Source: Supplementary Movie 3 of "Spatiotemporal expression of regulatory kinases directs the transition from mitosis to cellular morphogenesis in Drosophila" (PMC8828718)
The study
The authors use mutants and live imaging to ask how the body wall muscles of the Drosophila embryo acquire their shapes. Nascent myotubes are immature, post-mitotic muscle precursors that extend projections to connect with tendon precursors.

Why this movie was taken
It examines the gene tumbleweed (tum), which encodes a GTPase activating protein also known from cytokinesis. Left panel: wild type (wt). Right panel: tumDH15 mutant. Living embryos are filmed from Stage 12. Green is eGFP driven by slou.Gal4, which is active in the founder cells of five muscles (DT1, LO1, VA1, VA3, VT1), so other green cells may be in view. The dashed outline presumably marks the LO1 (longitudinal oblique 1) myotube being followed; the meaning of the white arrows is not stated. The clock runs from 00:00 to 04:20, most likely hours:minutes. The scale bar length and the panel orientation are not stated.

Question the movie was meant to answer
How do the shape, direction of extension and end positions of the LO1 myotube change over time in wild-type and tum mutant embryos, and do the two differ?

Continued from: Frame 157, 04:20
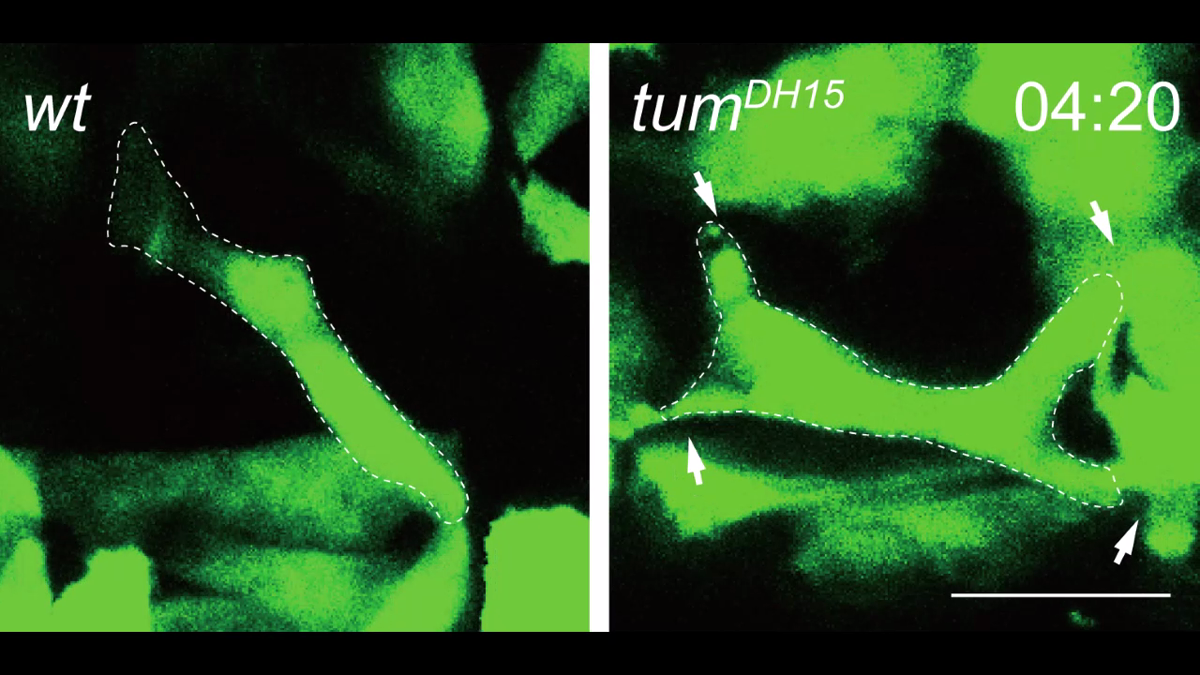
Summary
Each LO1 founder cell becomes a myotube that pushes its two ends toward tendon precursors, using actin and microtubules to build leading edges. Other imaging found that LO1 does this before fusing with myoblasts (PMC11417883). The wild-type cell starts as a short wedge (00:00), becomes bipolar by 00:35 and extends at both ends to 01:10. After 01:45 its bent body straightens, and after 03:35 its blunt end advances as a foot that dims, mostly because the dorsal side leaves focus. By 04:20 its span has grown about fivefold along one oblique axis. The *tum* mutant LO1 starts larger and three-cornered, becomes many-lobed by 00:35 and gains a long axis by 01:10. The near end, beside the bright body, forks by 01:20. The far fork is drawn from 01:40 but becomes clear in eGFP only from about 02:20, and all four prongs persist to 04:20. The mutant still elongates about 2.7-fold to a similar final span, so this cell can extend without normal Tum. Tum probably helps select one leading edge per end, perhaps through microtubules or Rho-family signalling, neither of which was labelled.

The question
The two genotypes differ, and the movie answers the question partly. Shape is clear: wild-type LO1 keeps one leading end per pole (01:10, 02:20, 03:25, 04:20), while the mutant holds two prongs per pole (02:20, 03:25, 04:20). Direction is less clear. Wild-type ends settle on one oblique heading; the mutant extends along two crossing diagonals, one roughly parallel to the wild-type path if both panels share an orientation. The prongs first marked by arrows lie on the other diagonal, which fits the authors' statement that *tum* myotubes often head for the incorrect attachment site. Final end positions can be compared only within each panel: two tips against four, with no tendon marker, and three mutant tips merge with labelled neighbours. One cell per genotype, hand-drawn outlines and unequal starting cells leave the cause open, including failed cytokinesis.

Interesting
First, the mutant cell's eGFP gathers in one large mass beside the near fork at 02:20, whereas wild-type LO1 shows two smaller swellings; by 02:50 each far branch of the mutant holds its own small swelling. Nuclei may cluster or enter rival branches without Tum, or the cell may be abnormally multinucleate. Confidence is low: eGFP later saturates, and in the companion wild-type recording nuclei do not consistently coincide with brighter eGFP. Nuclear and membrane markers, with founder nuclei counted before fusion, would test this and the failed-cytokinesis alternative.

Second, one of the mutant's diagonals may follow the normal heading, suggesting that guidance is retained and a second path is added. Confidence is low to moderate. Tendon markers, registered panels and many segments would show whether the extra prongs reach wrong sites; live microtubule plus-end imaging would show whether growth is split between prongs. In the companion microtubule recording, wild-type LO1 aligns its arrays along one axis, the state that such imaging should find disturbed.

Third, wild-type LO1's two ends may advance independently: one pushes out sideways at 00:20 to 00:30, and the foot moves nearly twice as far as the other end at 03:25 to 04:00. Each end may have its own cue response. Confidence is low to moderate, because the ends are faint and the foot leaves focus. Ablating tendon cells at one end would test it.

